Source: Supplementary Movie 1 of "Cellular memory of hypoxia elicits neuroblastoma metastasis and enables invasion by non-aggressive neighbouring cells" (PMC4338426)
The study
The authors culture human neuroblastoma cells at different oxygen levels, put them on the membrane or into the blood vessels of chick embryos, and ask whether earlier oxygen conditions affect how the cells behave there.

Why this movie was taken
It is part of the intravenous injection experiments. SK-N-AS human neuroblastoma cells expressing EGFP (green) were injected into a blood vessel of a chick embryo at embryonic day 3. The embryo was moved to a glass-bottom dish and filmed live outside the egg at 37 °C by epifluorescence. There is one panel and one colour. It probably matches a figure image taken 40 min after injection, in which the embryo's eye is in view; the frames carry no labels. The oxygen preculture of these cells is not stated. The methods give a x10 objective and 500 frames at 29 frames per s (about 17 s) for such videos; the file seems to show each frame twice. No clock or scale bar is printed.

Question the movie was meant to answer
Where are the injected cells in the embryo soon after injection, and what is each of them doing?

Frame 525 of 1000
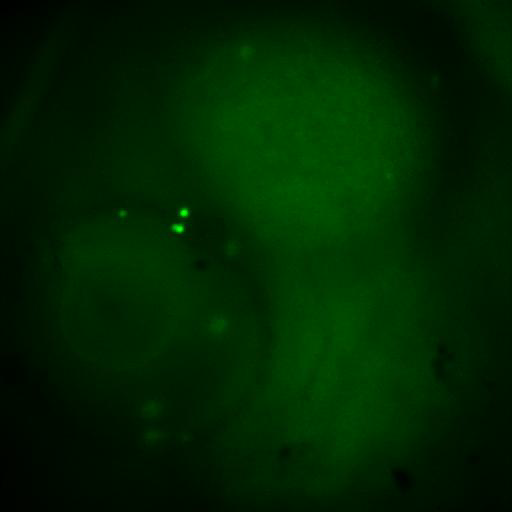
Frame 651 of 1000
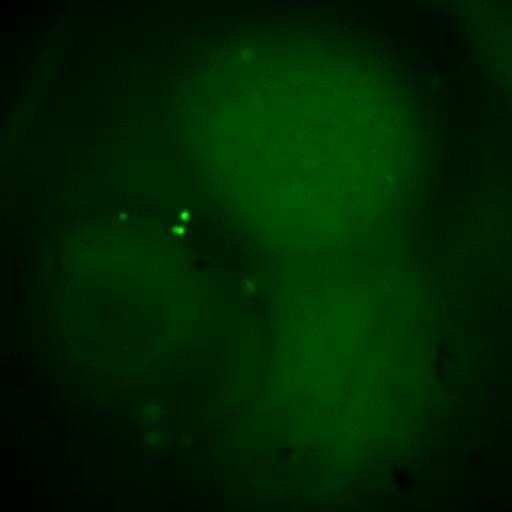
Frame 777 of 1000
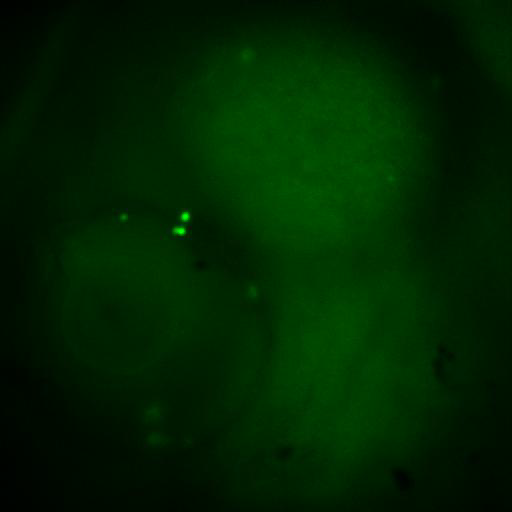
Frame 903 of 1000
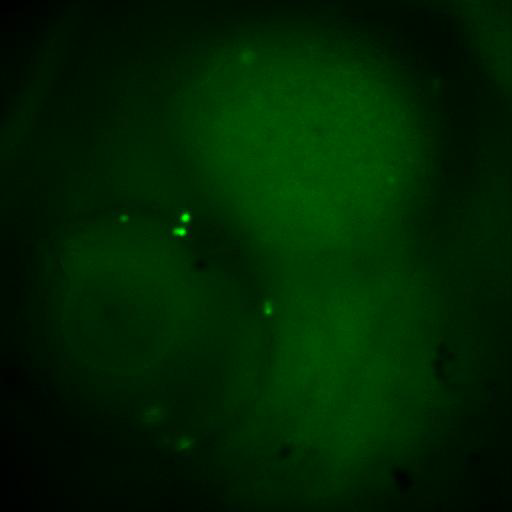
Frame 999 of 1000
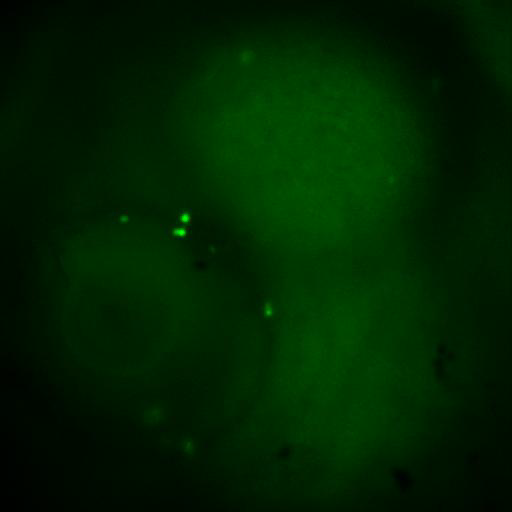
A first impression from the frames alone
A tumour cell held for about 12 s tapers, lets go and is caught again at a spot that was already occupied. Seen: the cell comes in and stops at about 2.7 s (frames 143-172). It keeps its place beside its neighbour through the whole head movement. By about frame 777 it tapers toward the third spot, and at frames 865-881 it slides about four cell diameters and stops there, brighter and sharper. The third spot is already faintly visible in frame 1. Inference: arrest at this stage is metastable, with slow deformation before release and a second trap a few cell diameters away. A still image at 40 min could count such a cell as stably lodged. It is one cell, so how common this is remains unknown.

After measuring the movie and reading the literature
Some tumour cells stop, slip and stop again
A tumour cell held for about 12 seconds in a chick embryo's head slipped a few cell widths and stopped beside a faint spot, and two more of about ten stopped cells in that clip also moved on, but its apparent stretching beforehand is better explained by a faint object that stayed behind than by the whole cell tapering.

What cannot be tested comes first. Nothing labels vessel, plasma or membrane, so the cause of holding and release, and even whether these cells are inside vessels, is inferred.

What is seen is narrower. In this one embryo, 3 of about 10 stopped cells or spots left a stopping place within 17 s and stopped again. In the second movie, 0 of 29 did. So reversible arrest is real here but is not shown to be general.

The cell in question arrived at frames 143-157, held for about 12 s through a movement of the head, and slipped away at 869-881. It was caught at intermediate positions, so it is one cell moving rather than one fading while another brightens. It stopped 3-4 in-focus diameters away, at or beside a faint spot present from frame 1. Cell X stopped twice for under a second each and was swept off; Y crept for nearly 5 s, jumped, and stayed.

Slow tapering before release is not supported. The bump appeared within about 0.2 s near frame 411, more than 7 s before release, and stayed when the cell left. I had claimed unchanged cell size from a fit that fixed the size, so I tested it properly. The spot image recorded only after release, added to the cell's earlier image, predicts the frames before release (rms 1.4 against 2.0-2.4 without it), with no such spot before frame 405. With its width free, the bright cell is no wider than before. A faint object had also been at this site before the cell came. A second object left behind is therefore my preferred account, at about 65%.

The same test also speaks against me. The cell lost about 18% of its light as the bump appeared, and the bump grew afterwards. Total light just after release matches that before. A lobe torn from the cell remains possible, though X and Y left no residue.

The paper says only that some cells had settled while others circulated. Figure 3c matches frames 807-865, before the slide; its arrows mark cells that do stay. Figures S1 and S2 concern tumours on the membrane and invasion, not this experiment. The nearest paper opened, PMC4140774, reports rolling, embolism and membrane shedding in live chick vessels. What is left as new is small: stop, release and re-stop times for three neuroblastoma cells in one E3 head.

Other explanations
1) Lobe or fragment of the same cell, left behind at release: about 28%. For: light passes from cell to bump, cell weight 0.98 to 0.81; flux sum conserved just after release, 5911 against 5938; bump grows over 7 s. Against: sudden appearance (0.2 s), unchanged core width, a faint object at the site beforehand. The flux match is also what an object hidden under the cell predicts. Cannot be separated without a membrane or nuclear label or depth.
2) One cell dims while another brightens: excluded by intermediate positions. <1%.
3) Codec ghost for the residual: about 5%. The bump precedes the cell's passage by 7.6 s, and sites vacated by X and Y return to or below baseline.
4) Head drift makes the slide: excluded; neighbour and eye cell stay put.
5) The third spot is tissue autofluorescence or debris rather than a cell: untested.
6) Adhesive release versus squeezing through: untested.

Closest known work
Nearest opened: PMC4140774 (passages): live chick CAM (day 11); stem cells roll and adhere in arterioles, melanoma cells embolise, distort and shed membrane; cells count as stationary after more than one frame. Same: live chick, injected fluorescent cells, stop and roll, and shedding. Left as new: single-cell stop, release and re-stop times for neuroblastoma cells in an E3 head, 3 cells in one embryo.
PMC13529746 (passages): cancer cells 'transiently tether' before firm adhesion in zebrafish brain vessels; the reversible idea is stated, no dwell times in what I read.
PMC5613480 (passages): adult zebrafish melanoma flowing or stably arrested, 73% at bends or branch points; release not reported in what I read.
PMC8222393 (passages): flow-permissive arrest, then endothelial remodelling; hours, zebrafish.
PMC13115945 (abstract only): rolling and arrest in vitro.
Follain 2018 and Osmani 2019 (cited) were not opened and may already report detachment.

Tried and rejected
Wrong tracker start, replaced. Dim-and-brighten swap rejected. First two-component fit used a fixed cell width and a spot position chosen from the data, so its 'unchanged size' was assumed; replaced by the held-out and free-width test. Codec ghost tested at three vacated sites and rejected. Frame doubling cannot be checked because only every second frame is kept. A 13.4 Hz line is probably lamp/camera aliasing. Release in Movie 2: 0 of 29; the same script did flag the slow-moving cell at frame 101. The automatic census of stopped spots is contaminated by tissue texture and was used only to check named spots. No hazard or dwell statistics: 3 cells are too few. Not runnable: vessel position, adhesion, depth, oxygen preculture.

